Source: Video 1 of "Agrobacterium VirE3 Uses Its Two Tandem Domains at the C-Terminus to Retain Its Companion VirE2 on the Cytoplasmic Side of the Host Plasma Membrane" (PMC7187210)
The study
Agrobacterium tumefaciens delivers T-DNA and virulence proteins, including VirE2 and VirE3, into plant cells. The authors tag these proteins with split fluorescent proteins, follow them in living Nicotiana benthamiana leaves, and test what parts of VirE3 do by deleting them.

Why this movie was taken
It is the control, with wild-type VirE3, for comparison with movies using altered or missing VirE3. Leaves of transgenic line Nb308A, which makes GFP1-10 and DsRed, were infiltrated with strain EHA105virE2::GFP11 and imaged by spinning-disk confocal microscopy two days later. Green is VirE2-GFPcomp: GFP11-tagged VirE2 from the bacteria that has joined GFP1-10 made by the plant cell. Red is DsRed, showing cellular structures. Single merged panel; 43 frames over about 1 min 55 s by the printed clock (about 2.7 s apart on average). Scale bar 20 µm.

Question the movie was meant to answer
Where is the delivered VirE2 in the host cells, and does its position change during the recording?

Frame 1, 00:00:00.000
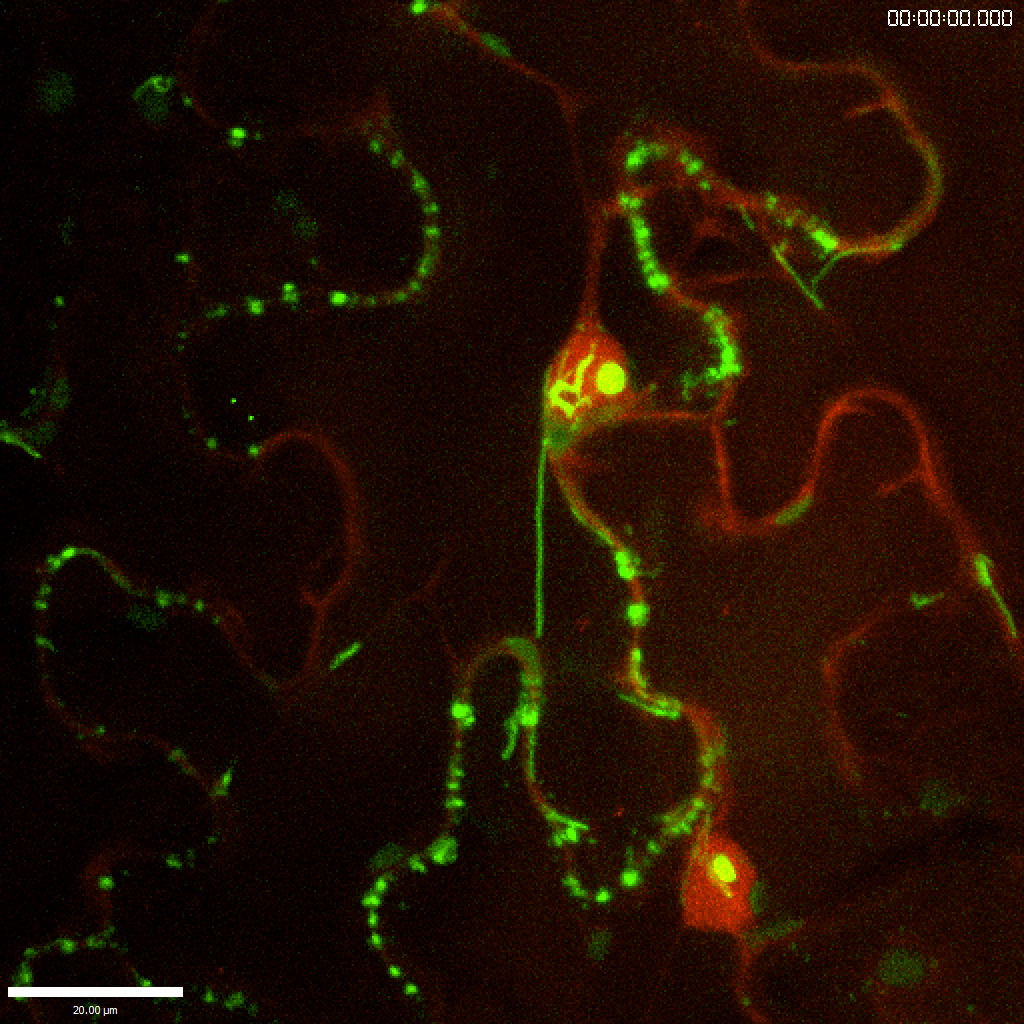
These are jigsaw-shaped leaf epidermal cells in which a large vacuole presses the cytoplasm into a thin layer against the wall. DsRed marks that layer, the strands crossing the cell and two nuclei. Agrobacterium outside the cells exports VirE2, a protein that coats single-stranded T-DNA, through its type IV secretion system. The tagged VirE2 fluoresces only after joining GFP1-10 made by the plant, so the signal reports protein already delivered. Earlier work suggests that VirE2 enters from the host membrane by endocytosis and travels along the ER and actin with myosin. VirE3 can bind VirE2 and importin-α, so it may aid nuclear import; this control retains normal VirE3.

Delivery is well advanced at two days. VirE2 studs the cell borders as rows of puncta, probably at or near entry sites, and also forms rods and filaments, one about 20 µm long running from beside the central nucleus. Both nuclei hold VirE2: the central one contains a compact body and a bent filament, the lower one a bright elongated body. Whether the compact bodies are nucleoli or VirE2 aggregates is unclear. Fainter discs are probably plastids. One frame shows where VirE2 has accumulated, but not whether it is moving; the recording will test that.

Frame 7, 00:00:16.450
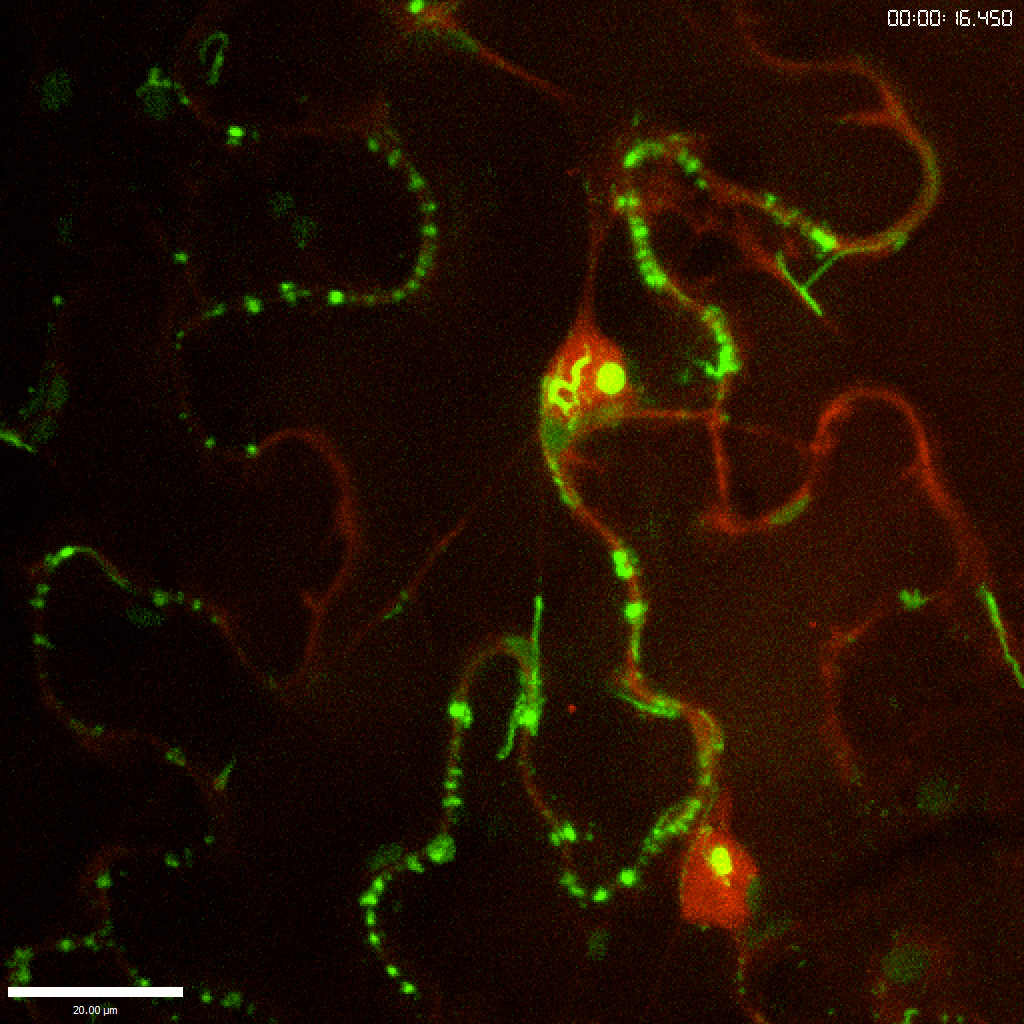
VirE2 in the cytoplasm is mobile. The long filament beside the central nucleus slides lengthwise away from it and down into the cytoplasm lining the neighbouring lobe. Its trailing end travels about 18 µm in 16 s, near 1 µm/s on average, with a fastest step of over 2 µm/s around 8–11 s and then slowing as it reaches the border. A faint DsRed strand remains along its former path, so it was probably carried through a cytoplasmic strand crossing the vacuole. That speed suits actin–myosin-driven streaming and is too fast for diffusion of so long an object; some shortening cannot be excluded. Being beside the nucleus therefore did not mean it was about to enter.

Elsewhere, a rod in the left-hand cell leaves its place and a looped filament appears at another cell's edge, while a new DsRed strand spans the right-hand cell. The border puncta, by contrast, hold position, suggesting anchorage at the membrane or wall. VirE2 inside the central nucleus also stays put, with no import visible.

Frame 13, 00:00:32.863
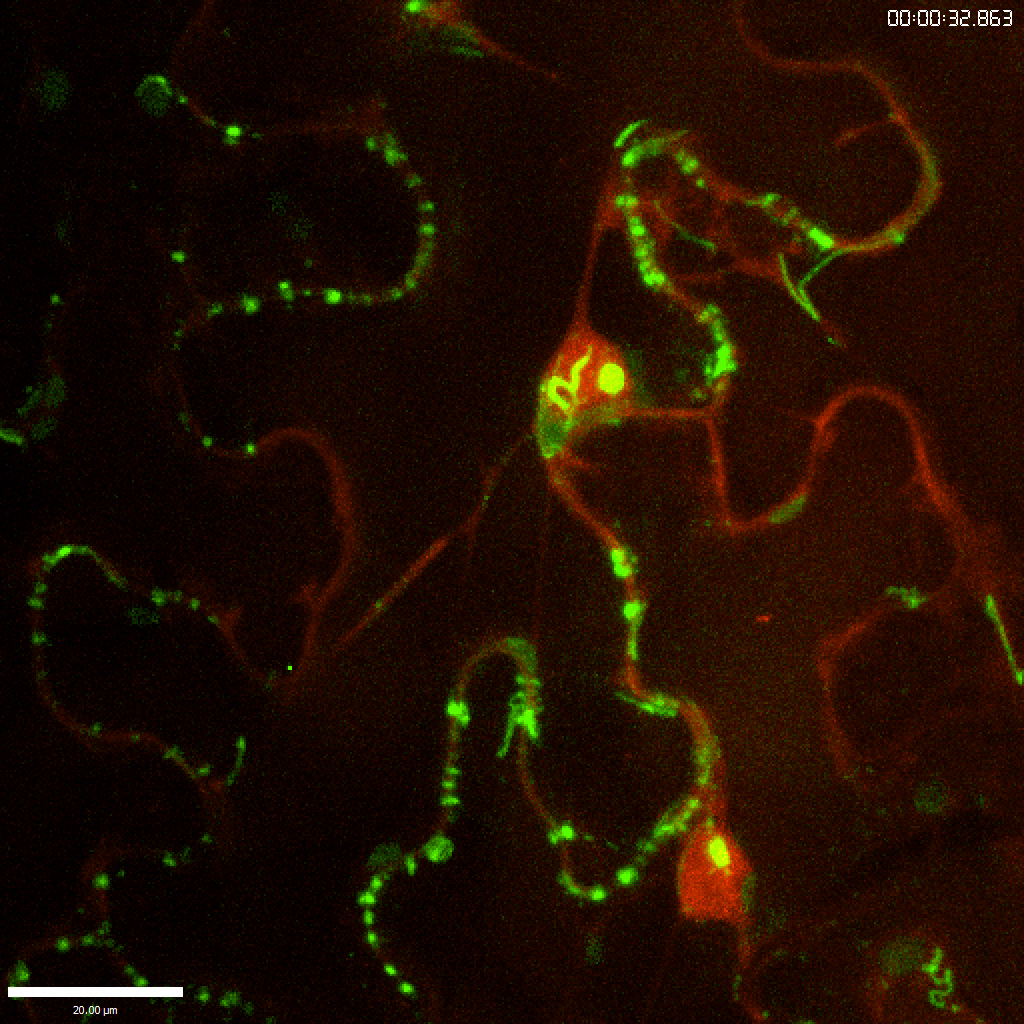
Streaming cytoplasm keeps redistributing VirE2 filaments, and the strands bend and fold them. The long filament finishes its run within one frame, entering the border of the lobe, where it now probably lies crumpled among the VirE2 already there. In the upper lobe, a thin filament leaves the studded border and its front slides along a cytoplasmic strand, about 9 µm in 11 s. At about 0.8 µm/s, a little slower than the earlier run, this still fits actin–myosin transport. A nearby straight rod bows, so these assemblies are flexible.

In the upper-left cell, the looped filament straightens, touches the border by 22 s and slides along it, merging with or passing a bright punctum by 33 s. A border spot can therefore gain VirE2 from a passing filament, at least briefly. A zigzag filament slides into view beside a plastid-like disc in another cell.

VirE2 in the border just below the central nucleus moves toward it: from 14 to 30 s the streak's trailing end draws up about 7 µm and VirE2 gathers against the disc at the nuclear flank. This is approach along the cortical cytoplasm, not entry; the nucleus keeps the same body and filament. Most border puncta stay fixed.

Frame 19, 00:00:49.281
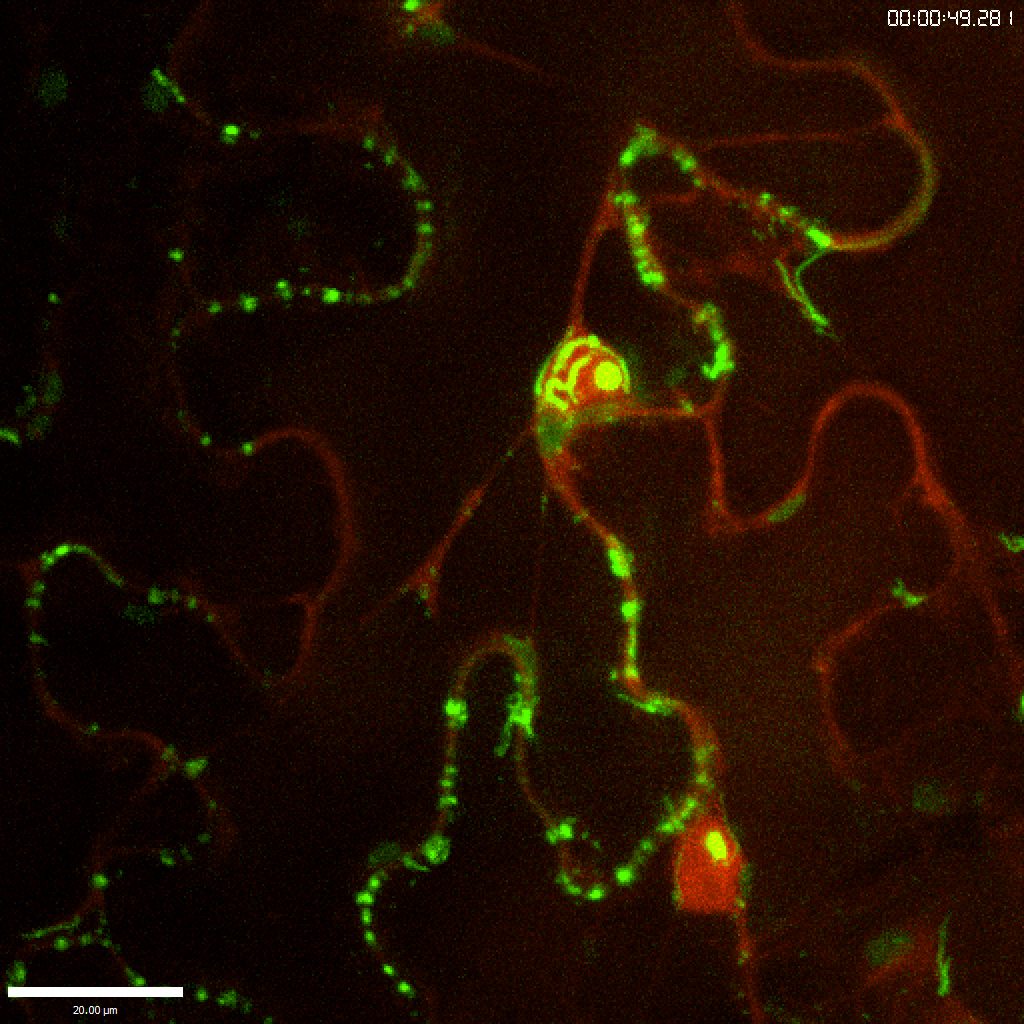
A VirE2 filament now travels toward the nucleus. At the tip of the upper lobe, it leaves the border and slides tip-first down the cytoplasmic strand leading to the central nucleus. Its front covers about 18 µm between 38 and 44 s, roughly 3 µm/s and faster than the earlier outward run, again fitting myosin-driven streaming along actin. By 46 s it bends over the nucleus while its tail is still on the strand; by 49 s the strand has cleared and VirE2 follows the nuclear rim as an arc. It has probably wrapped around the envelope or its perinuclear ER; the arc does not show entry through the pores.

The internal filament and compact body persist, so this is nuclear approach, with no import established. Elsewhere, the thin upper-lobe filament runs on toward the paired rods, the zigzag filament straightens, and DsRed strands branch and reform, while most border puncta stay put.

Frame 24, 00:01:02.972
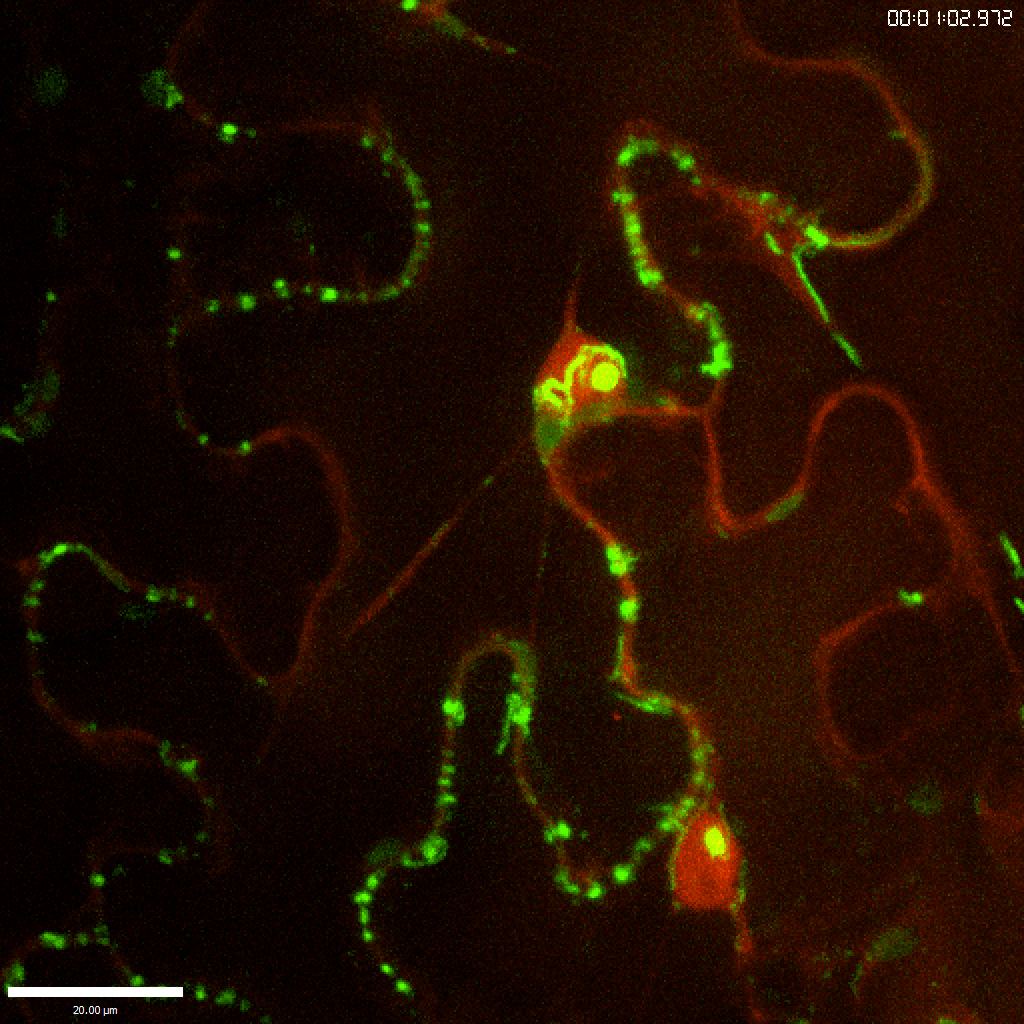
Reaching the nucleus leaves VirE2 there as well as sending some back. From 52 s faint VirE2 runs from the rim into the upper strand, lying farther up at 55 and 57 s, and the shoulder of the nucleus below that strand clears. But much of the arriving arc is not lost: it gathers toward the other side and settles as a loop over the compact body, meeting the tip of the bent internal filament and ending at the far rim. VirE2 signal just above the compact body, steady before the filament arrived, has more than doubled by 63 s. The loop could lie on the envelope or its perinuclear ER, or part of it could have entered; a single optical plane cannot tell. Its resting place is thus the question to follow, while the bent filament and compact body persist beneath it.

In the upper lobe, the forked rods resolve into a straight filament beside a DsRed strand. Between 60 and 63 s its leading segment advances about 6 µm, over 2 µm/s, leaving a gap; the filament may have broken, or two lay end to end. Small VirE2 pieces also enter the thin strands below the nucleus. Most border puncta and the lower nucleus's VirE2 stay put.

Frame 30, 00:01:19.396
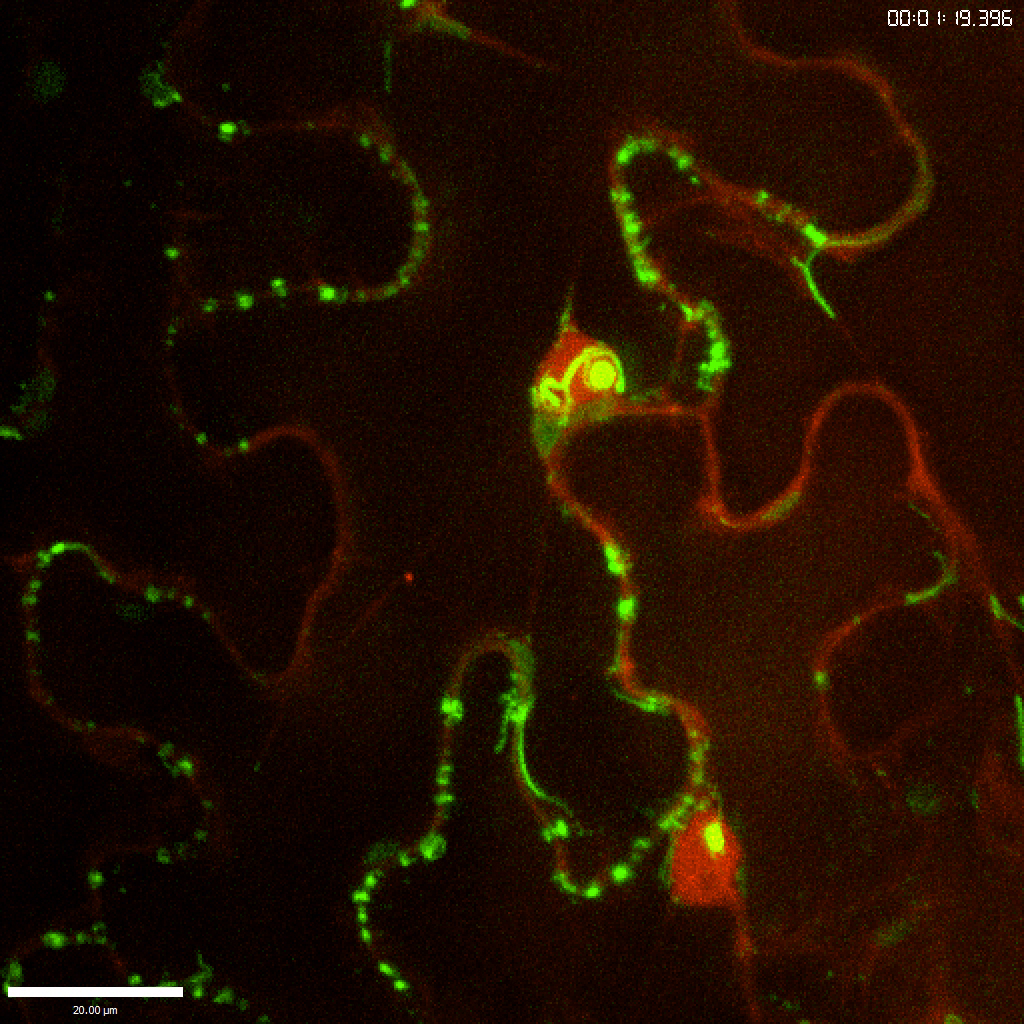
VirE2 filaments can reverse course as well as travel onward. In the upper lobe, the leading segment no longer lies ahead: between 63 and 66 s the tip draws back about 6 µm, over 2 µm/s, becoming briefly thickened. It probably recoiled or folded back while still tethered, which weakens the earlier idea of a break, although loss of the segment from focus would look similar. The shortened filament then stays there while a thin DsRed strand continues beyond it.

The central nucleus receives another visitor. VirE2 comes down the upper strand at 66 s, lies along the nuclear shoulder as a thin filament from 1:08 to 1:17, and has mostly cleared by 1:19. The earlier loop over the compact body, by contrast, remains, its end thickening at the far rim. Contact with the nucleus can therefore be brief or lasting; neither case shows passage through the pores.

Elsewhere, a filament about 15 µm long appears beside the border in the lower lobe. It is faint along most of its course at 1:08 and bright by 1:14, so it probably drifted into the focal plane or slid in from another depth rather than growing out of the adjoining clump. In the right-hand cell, a compact patch opens into a hook, which shows that a clump can be a folded filament. Most border puncta remain fixed.

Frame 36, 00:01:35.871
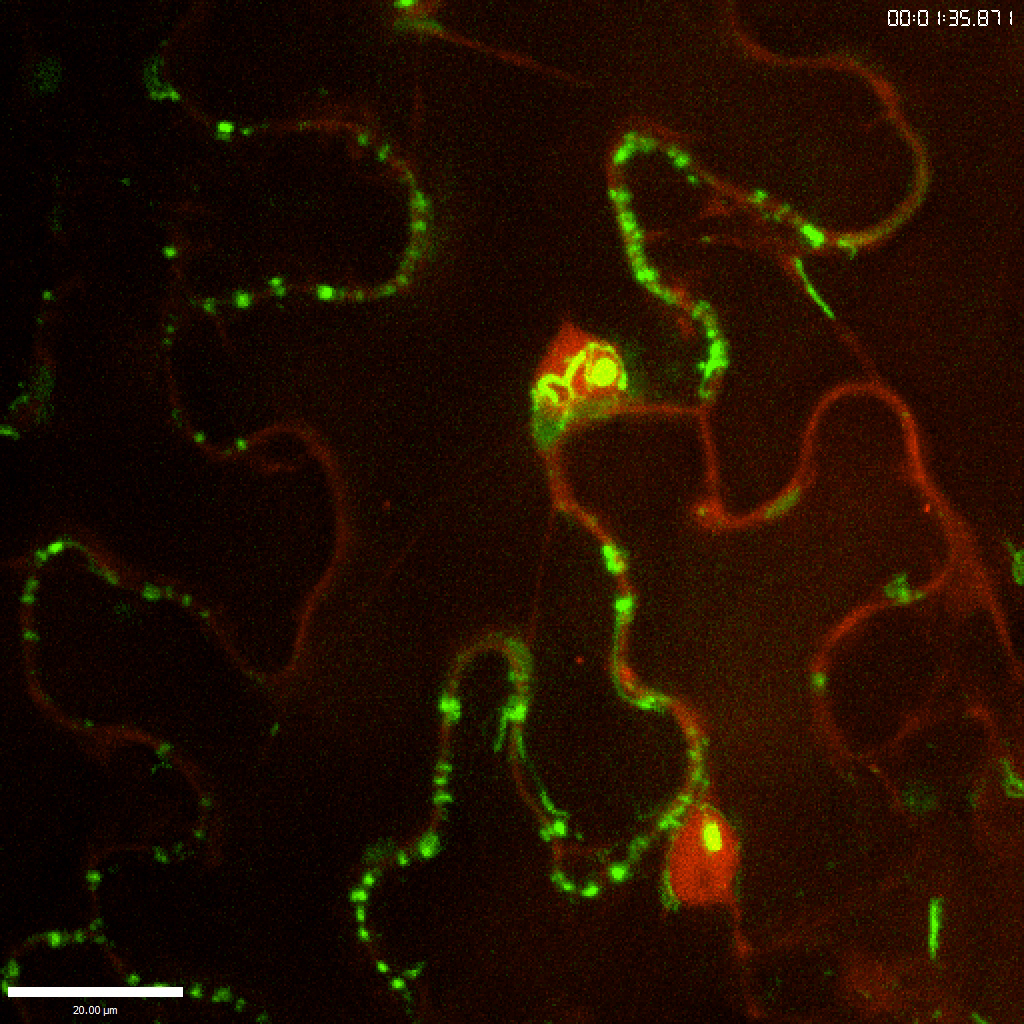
VirE2 filaments keep exchanging between strands and the cortical cytoplasm, and some border clumps prove to be changeable filament masses. In the right-hand cell, the hook shortens and folds from about 1:27 until it is a compact patch again; this probably reflects local flow or a pull on a tethered, flexible filament rather than VirE2 being lost. In the upper-left cell, a thin filament slides along a faint strand into the studded border at about 2 µm/s and runs on along it, indistinguishable among the VirE2 there by 1:30. The lower-lobe filament shrinks back toward its far end, apparently sliding into the border clump there. Near the lower right, a VirE2 rod enters view at about 1:22, is briefly forked, and advances lengthwise about 9 µm between 1:25 and 1:36, near 0.8 µm/s, so transport speed varies between filaments.

VirE2 clears from the strand above the central nucleus, but the loop over its compact body stays, its end now a bright bead at the far rim. More VirE2 gathers on the lower nucleus's flank, probably outside the envelope. The bodies inside both nuclei and most border puncta persist.

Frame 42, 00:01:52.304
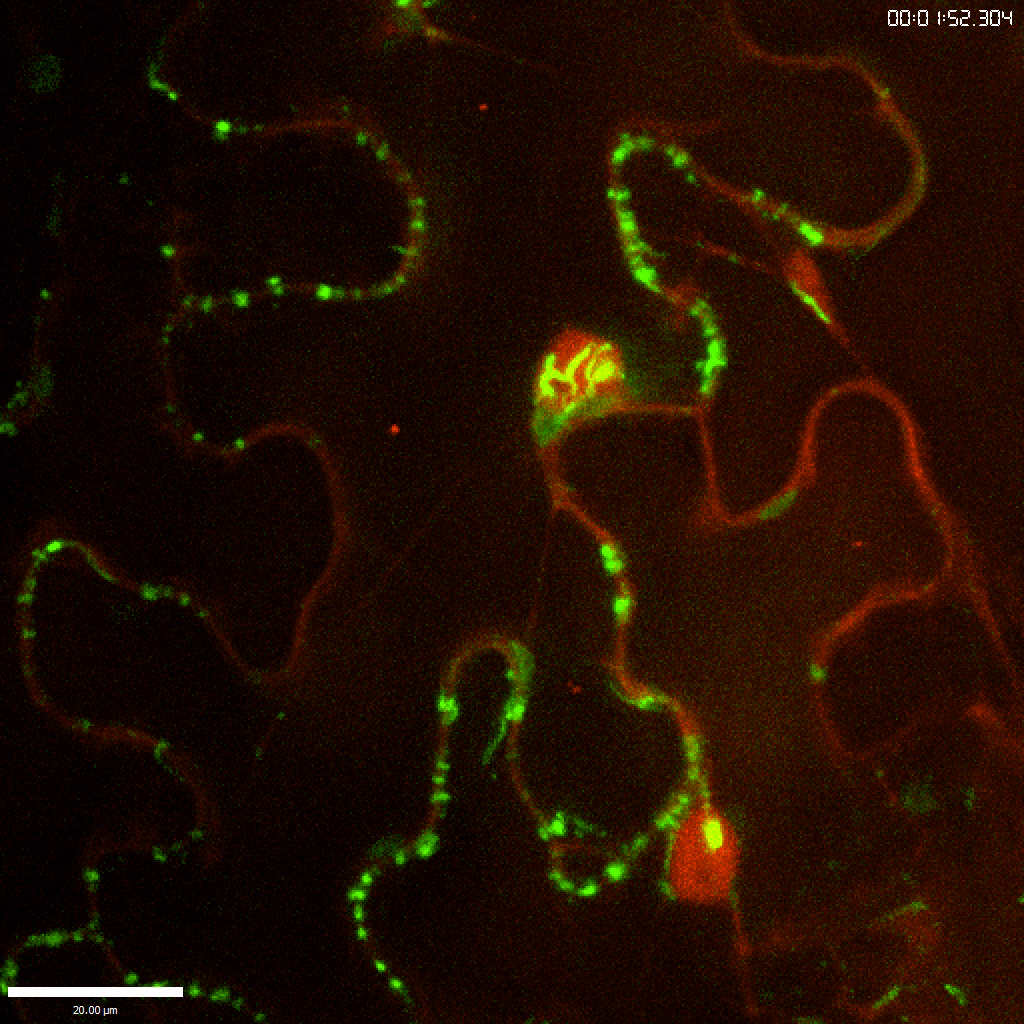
The clearest change is in the central nucleus, where the bright compact body shrinks from about 7 to under 3 µm² between 1:36 and 1:52 and sinuous VirE2 filaments become visible beside it. The body is reduced, not gone. Border puncta nearby stay sharp while the peak of the DsRed-filled nucleus flattens, so the nucleus has probably rolled or shifted in depth, bringing another part of its VirE2 into view; some unwinding of the body is also possible.

VirE2 also keeps arriving at this nucleus. A short rod reaches its upper shoulder by 1:41–1:44, rounds up, and by 1:50 meets the bundle of bent filaments, where it stays as an upward branch. The bead at the far rim fades over the same interval. The overlap could mean that the rod joined nuclear VirE2 or that it lies on the envelope above it, so import is not established.

In the upper lobe, DsRed-labelled cytoplasm swells around the tethered filament from about 1:44, while the filament barely moves: cytoplasm can build up around VirE2 without carrying it off. The right-hand cell's patch vanishes by 1:41. The lower-right rod bends into a hook at 1:41 and by 1:44 has dimmed and parted into fainter curved filaments that line the cytoplasm there, as bending or a change of depth would produce. The lower nucleus's body and most border puncta persist.

